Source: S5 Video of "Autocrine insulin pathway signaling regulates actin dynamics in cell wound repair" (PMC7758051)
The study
The authors use a laser to wound the cortex of single-celled (syncytial) Drosophila embryos at nuclear cycle 4-6, film the repair, and test the roles of transcription, translation and insulin signalling.

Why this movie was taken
It compares embryos with reduced insulin/insulin-like pathway components or actin regulators. All express the actin reporter sGMCA (GFP, shown in grey). Nine panels: A, Ilp4 mutant; B-H, RNAi knockdown of InR (two RNAi lines), chico, Pi3K21B, Akt1, FoxO, Reptor and Girdin; I, reduced chickadee (profilin; chickadee221/wimp). No control panel. Below each image, a curve gives smoothed fluorescence (arbitrary units) along a 10-pixel-wide strip across the wound area; grey band, 95% CI; vertical axes differ. Left to right on the curve is normally top to bottom of the image. Confocal projections; first frame unwounded (UW), then time after wounding to 1800 s. Methods: every 30 s for 15 min, then every 60 s. Laser target 16 x 15.5 µm; no scale bar.

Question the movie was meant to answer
How do actin and the wound area behave over time after laser wounding in each genotype, and do the genotypes differ?

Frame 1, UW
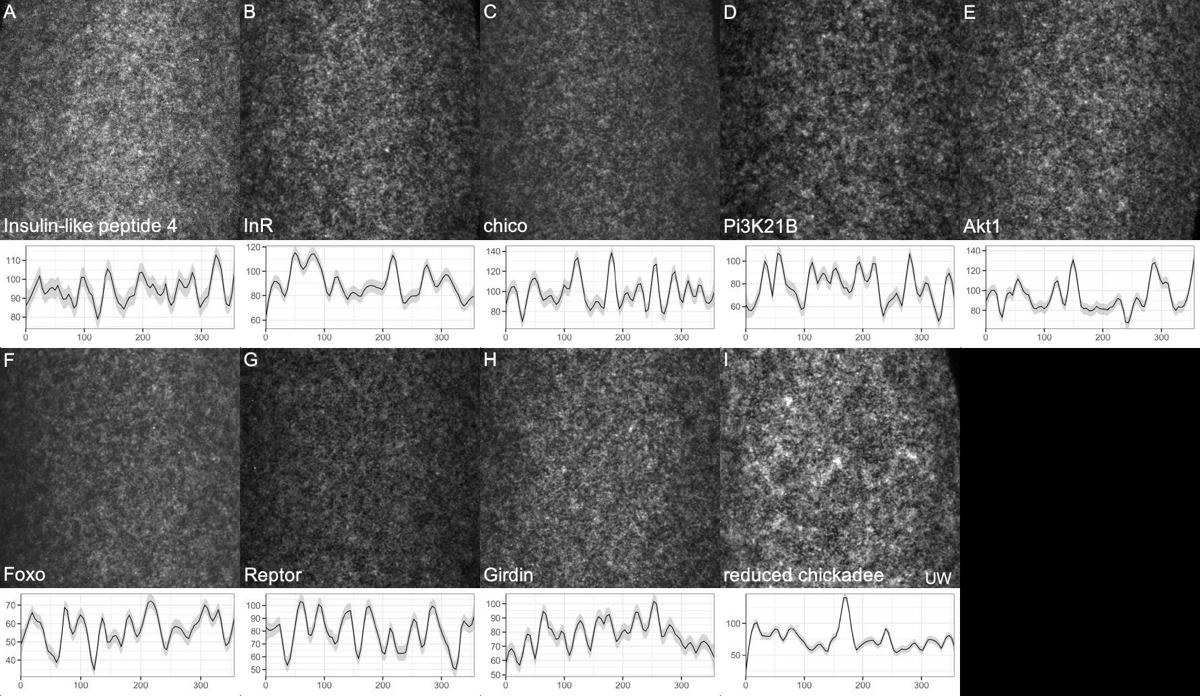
Each panel shows the cortex of one very large cell, the syncytial Drosophila embryo, in which dividing nuclei share one cytoplasm. Beneath the plasma membrane lies a thin actin meshwork; sGMCA, a GFP-tagged moesin actin-binding fragment, reports its filaments. In other work on this embryo, a laser hole lets in calcium, vesicles plug the membrane, and Rho-family GTPases build an actin ring that draws the cortex closed before it is remodelled (PMC9497110).

The experiment asks whether that response needs insulin signalling: the ligand Ilp4, its receptor InR, the adaptor chico, the PI3-kinase subunit Pi3K21B and Akt1, then FoxO and Reptor as transcriptional outputs. Girdin, an actin-binding Akt target, and profilin (chickadee), which feeds actin monomers to growing filaments, may link the pathway to the cytoskeleton.

The cortex is still intact: actin forms a continuous mesh in every genotype, with no hole or ring, and the profiles fluctuate without a central trough. None of these reductions therefore abolishes the resting cortex. The reduced-chickadee embryo looks clumpier because its mesh is both bright and coarse, but Pi3K21B and the study's own control (S3 Video) are about as coarse, so this need not reflect low profilin. With one embryo per panel, overall brightness differences say little about genotype.

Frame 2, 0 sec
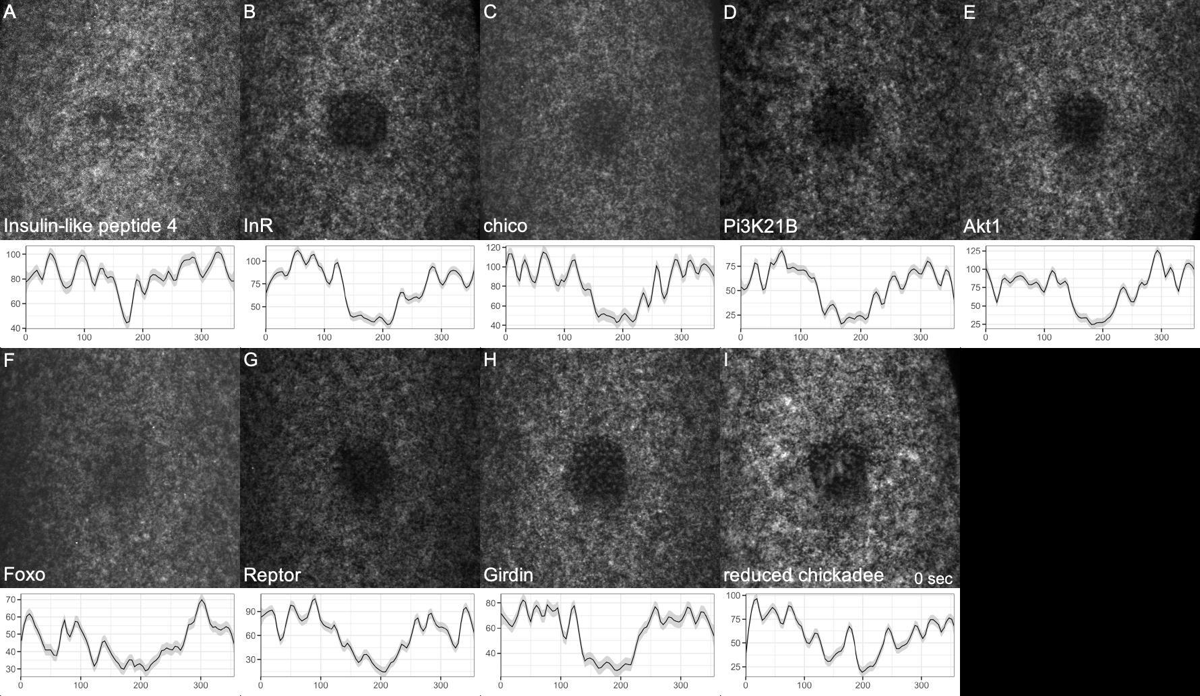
The laser has just destroyed a patch of cortex in every embryo, and the cell has not yet visibly responded. sGMCA signal collapses in a roughly laser-sized central area, with troughs falling to about a quarter to a half of the surrounding cortex in most genotypes. Bleaching of GFP may contribute, so loss of signal alone does not measure how much actin was destroyed. No rim is brighter than the neighbouring mesh, fitting other work in which calcium entry and Rho-family signalling must come before actin accumulates.

The starting injuries look unequal: the Ilp4 embryo shows only a small, narrow dip, and the chico and FoxO areas are faint, whereas InR, Pi3K21B, Akt1, Reptor and Girdin have clear holes. This could reflect focus or laser delivery rather than genotype. In the reduced-chickadee embryo, actin clumps remain inside the wound and split its trough in two, perhaps remnants of its coarse cortex. The fine regular dots within several wounds are probably laser marks, not new actin.

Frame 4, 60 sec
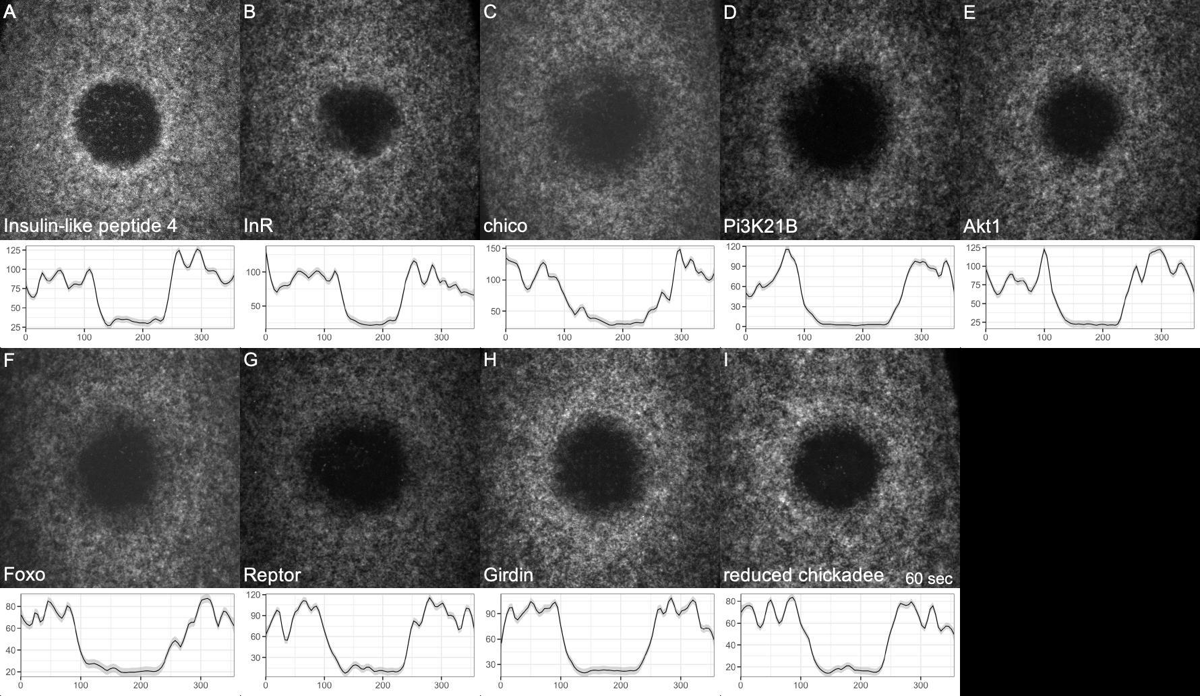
The cortex is recoiling from the injury: in every embryo the actin-free area is wider than at 0 s, and its profile has a broad, flat floor. Ilp4 and InR reach full size by 30 s, and Girdin and reduced chickadee nearly so, but chico, Pi3K21B, Akt1, FoxO and Reptor are still opening; in Pi3K21B and Reptor the radius has grown about 1.8-fold. A cortex under tension, cut loose at the hole, would open this way, though continued actin disassembly at the margin could contribute. The Ilp4 embryo now has a full-sized, sharply bounded hole, so its small dip at 0 s did not mean a lesser injury.

Actin recruitment is only beginning. The Ilp4 embryo has a thin, brighter rim, Girdin a diffuse halo, and the Pi3K21B and Akt1 profiles peak beside the wound, but none has a thick, compact ring. Compression of recoiling mesh could also brighten these borders. Two control embryos from the same study (S2 and S3 Videos) already have a broad, continuous ring at 60 s, and published wild-type timing is 60 ± 6 s (PMC10036328). Ring assembly here therefore looks late, and the longer opening would fit a cortex that is not yet braced at its edge. One embryo each cannot establish a genotype effect.

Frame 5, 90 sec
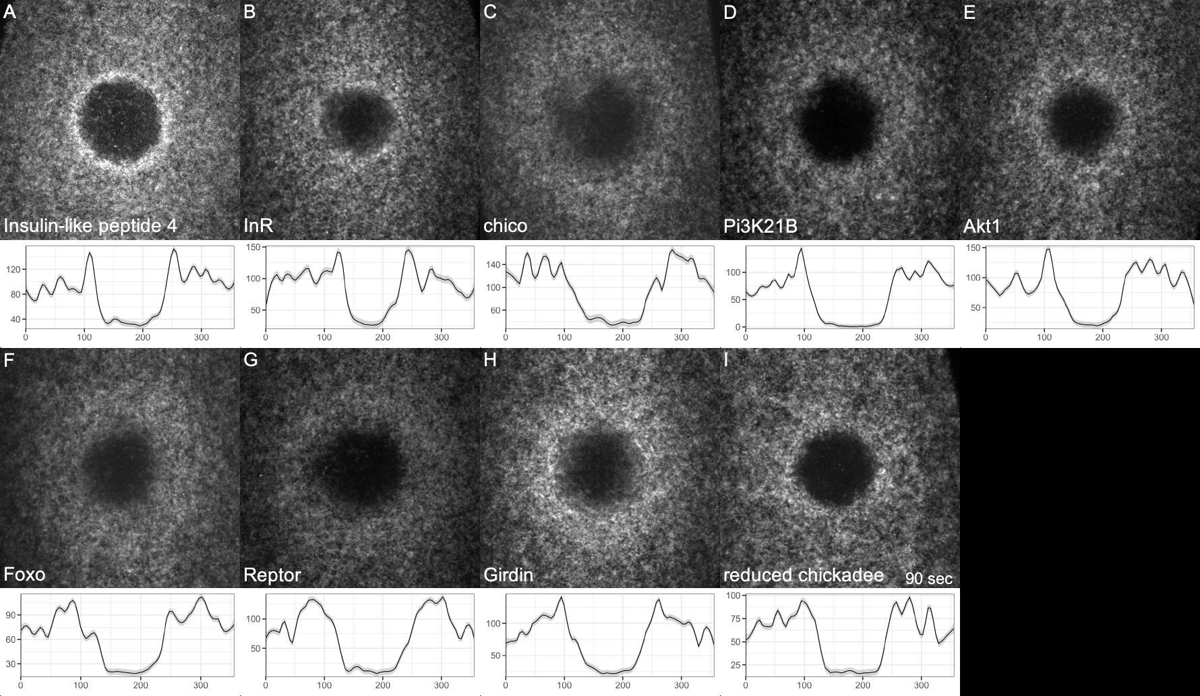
The cortex has stopped recoiling and begun to repair: the actin-free area is smaller in every embryo, by about a quarter to a third in radius in InR, Girdin, chico, Pi3K21B and FoxO, while actin builds up at the margin. Because the rim brightens as the hole narrows, compression by recoil now explains it less well, and local filament assembly or inward flow of cortical actin becomes more likely.

Ilp4 is furthest toward a ring, with a nearly continuous bright rim and sharp peaks on both sides of its trough, though its hole has narrowed only about 12% in radius; actin accumulation therefore precedes most closure there. InR also peaks on both sides, while Pi3K21B and Akt1 peak mainly on one. In Girdin, faint actin fills the outer hole inside thin bright arcs, suggesting new mesh growing or being drawn inward.

The reduced-chickadee hole has also narrowed little and has no compact rim, which would fit slow filament growth with little profilin, but Reptor's rim is also diffuse. In the study's control (S3 Video) a thick ring already encloses a hole well under half its peak area, so repair in all these embryos lags behind it.

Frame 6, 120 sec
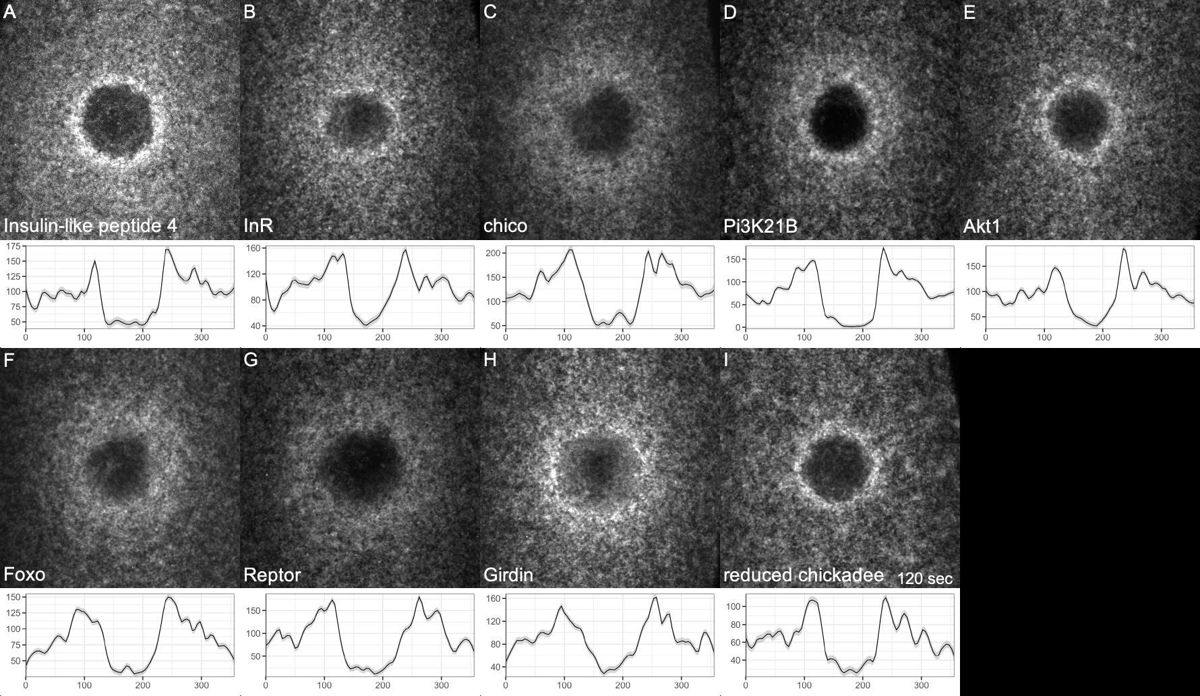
Every embryo is now concentrating actin around its wound, and every hole is shrinking. Flanking peaks rise well above the distant cortex: in chico they go from about 160 to 205 while the outer cortex stays near 110, so actin is gathering locally rather than the whole image brightening. Local assembly and inward cortical flow could both contribute.

The pattern differs between embryos. Pi3K21B and Akt1 now have rims that peak on both sides of narrower troughs, and the Ilp4 hole keeps closing behind its rim. In chico, FoxO and Reptor, actin forms a broad halo without a sharp ring. Reptor's dark area falls by nearly half as faint actin encroaches from the margin, yet with chico, Ilp4 and Pi3K21B it remains among the largest. Girdin closes differently: bright arcs stay near the original margin while fainter mesh fills inward, leaving a small dark core.

The reduced-chickadee embryo has gained a nearly continuous rim within 30 s, about a minute after the study's controls (S2 and S3 Videos), so ring assembly there is delayed rather than absent; remaining profilin, or existing filaments drawn in, may suffice.

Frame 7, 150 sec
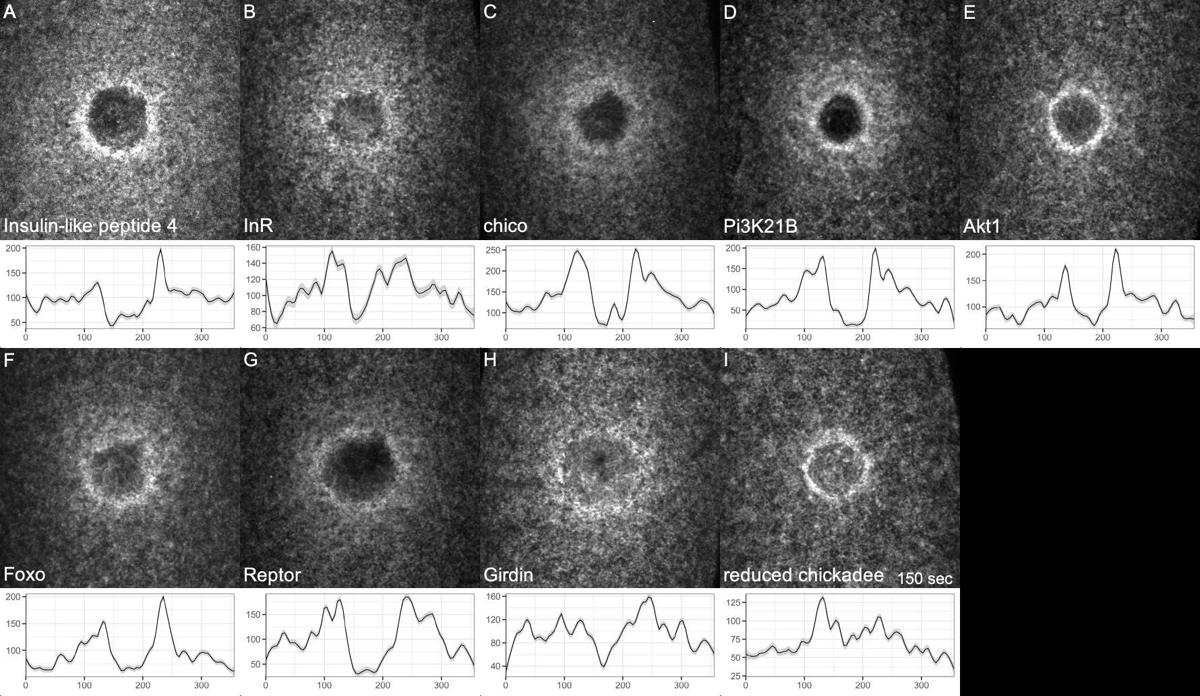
The cortex is now closing its wounds in two ways: actin at the rim is tightening inward, and in some embryos actin is also reappearing inside the hole. In Akt1, Pi3K21B and reduced chickadee, the flanking peaks sit about a quarter closer together than 30 s ago. The Akt1 rim has sharpened into a compact ring, and FoxO's broad halo is condensing into a rim. Ring contraction, or assembly on its inner side with loss outside, would both fit.

The reduced-chickadee wound has changed most inside: its trough has largely gone, with a fine mesh within the ring at least as bright as the distant cortex. Actin also returns inside the InR wound, and Girdin retains only a tiny dark core as its rim fades. This probably reflects new mesh assembling beneath the repaired membrane, although cytoplasmic actin rising into the projection could contribute. Pi3K21B and Reptor interiors stay nearly empty, and Reptor remains the widest dark hole, so infilling is not needed for rim build-up.

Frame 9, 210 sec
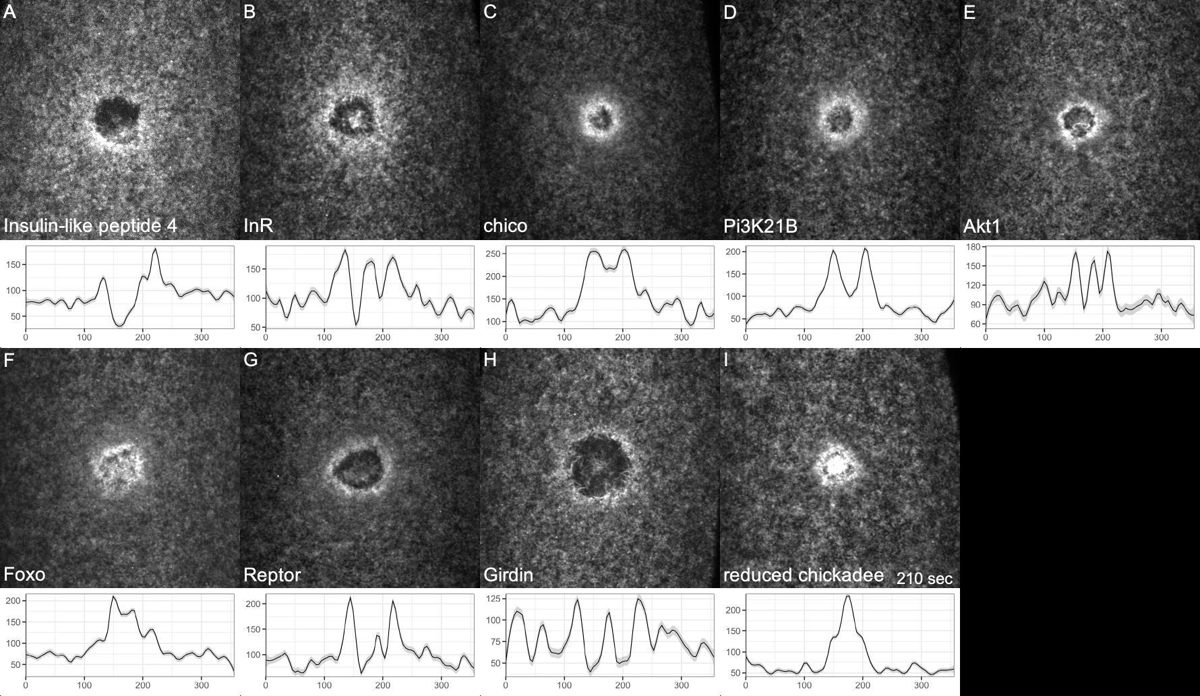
Most embryos are now contracting their wounds and rebuilding actin inside them. Flanking peaks move from about 90–100 to 55 units apart in chico and Pi3K21B, while chico's trough rises from roughly 70 to above 200. Actin that was spread as a halo thus ends up in a tight ring, favouring inward flow plus local assembly. Akt1 and Reptor rings tighten too, whereas Ilp4 narrows only modestly and stays largely empty.

Infilling takes several forms: InR builds a central actin patch separated from its rim by a dark gap, suggesting assembly within the wound, while FoxO fills with coarse mesh. Reduced chickadee has collapsed fastest, its ring becoming a solid cluster over four times the distant cortex, so low profilin clearly does not block closure here. That solid disc is also what the study's controls show at this time (S2 and S3 Videos), so despite its late ring this embryo now resembles normal repair most closely.

Girdin goes backwards: its interior mesh breaks up into a wide dark hole with a faint central swirl. That mesh was either unstable or out-of-plane actin, so infill had not closed this wound.

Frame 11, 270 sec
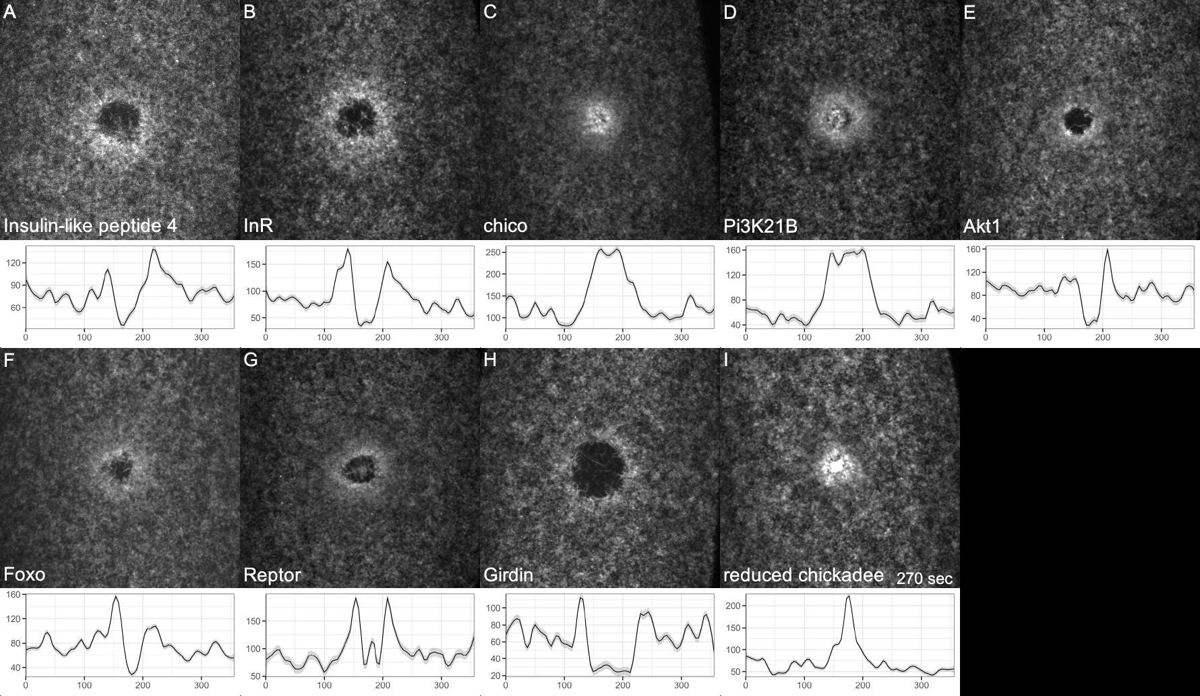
The wound interior now goes two ways: some embryos keep the actin they have rebuilt, while others lose it. In InR, the central patch breaks up and the trough becomes a flat floor near 40. Akt1 and Girdin lose their central peaks, and FoxO's coarse infill gives way to a small dark hole. The interior actin in these embryos was therefore transient, correcting my earlier view that it was probably new cortex. Disassembly or pulling into the rim could clear it, as could movement of deeper actin out of the projection.

In chico and Pi3K21B, actin instead fills the trough into a plateau as the ring merges inward; chico's peak near 255 is probably clipped. Reptor keeps tightening around a small central peak, and reduced chickadee remains a dense cluster.

Rim actin falls in Ilp4 (about 180 to 140) and on one side of Akt1, with little narrowing between peaks. Girdin stays widest, its margin not advancing, suggesting stalled closure.

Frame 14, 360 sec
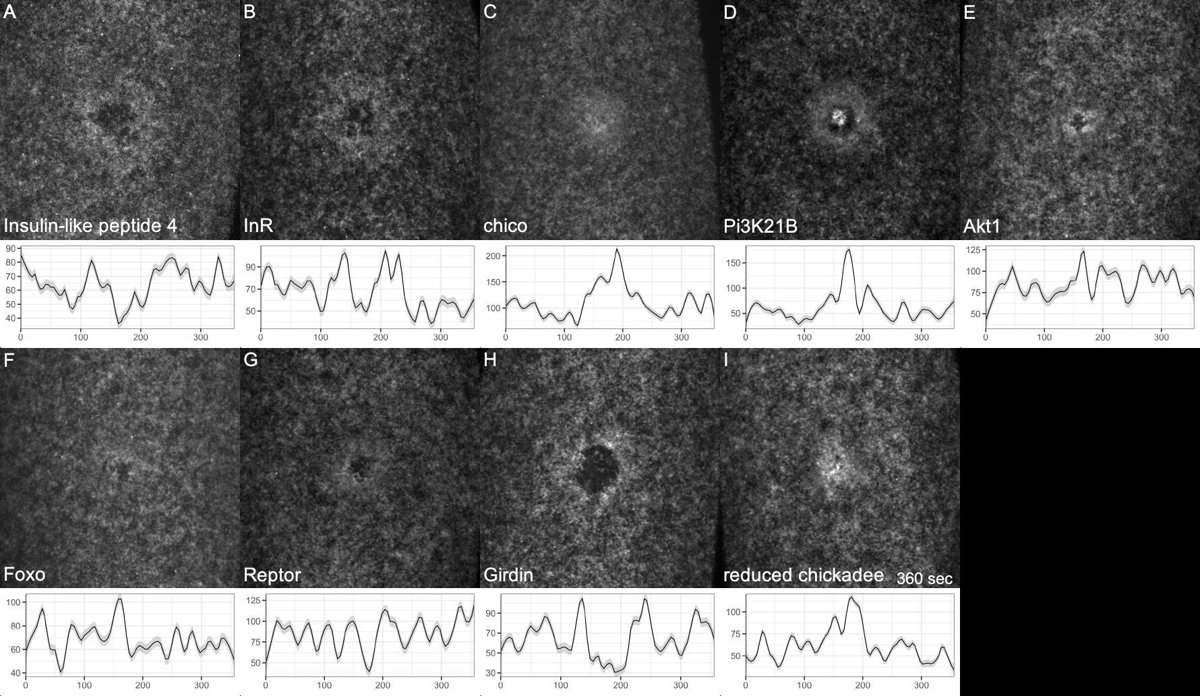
The cortex is now dismantling much of its wound-associated actin, in several embryos before the hole has closed. InR's rim falls from about 155–175 to roughly 100, Ilp4's from 110–140 to about 80, and Reptor's from 190 to near the fluctuations of distant cortex, yet each retains a dark centre. Distant cortex dims much less, so bleaching alone cannot explain this. Falling Rho-family activity or net filament disassembly is probable. Rim actin spreading into nearby mesh could contribute, since the Ilp4 and InR borders become diffuse. In the study's controls (S2 and S3 Videos), by contrast, the wound is already a solid bright disc, so ring loss around an open hole looks premature.

The remaining gaps fill slowly: Akt1's trough rises from about 30 to 65–70, and FoxO's hole nearly blends into the cortex.

Closed wounds also remodel, reduced chickadee falling from about 220 to 115 and chico more modestly. Pi3K21B instead condenses its plateau into a bright core, separated from a faint halo by a dark gap.

Girdin keeps its rim and the largest hole, but the hole loses about 40% of its area, so closure is slow rather than stalled.

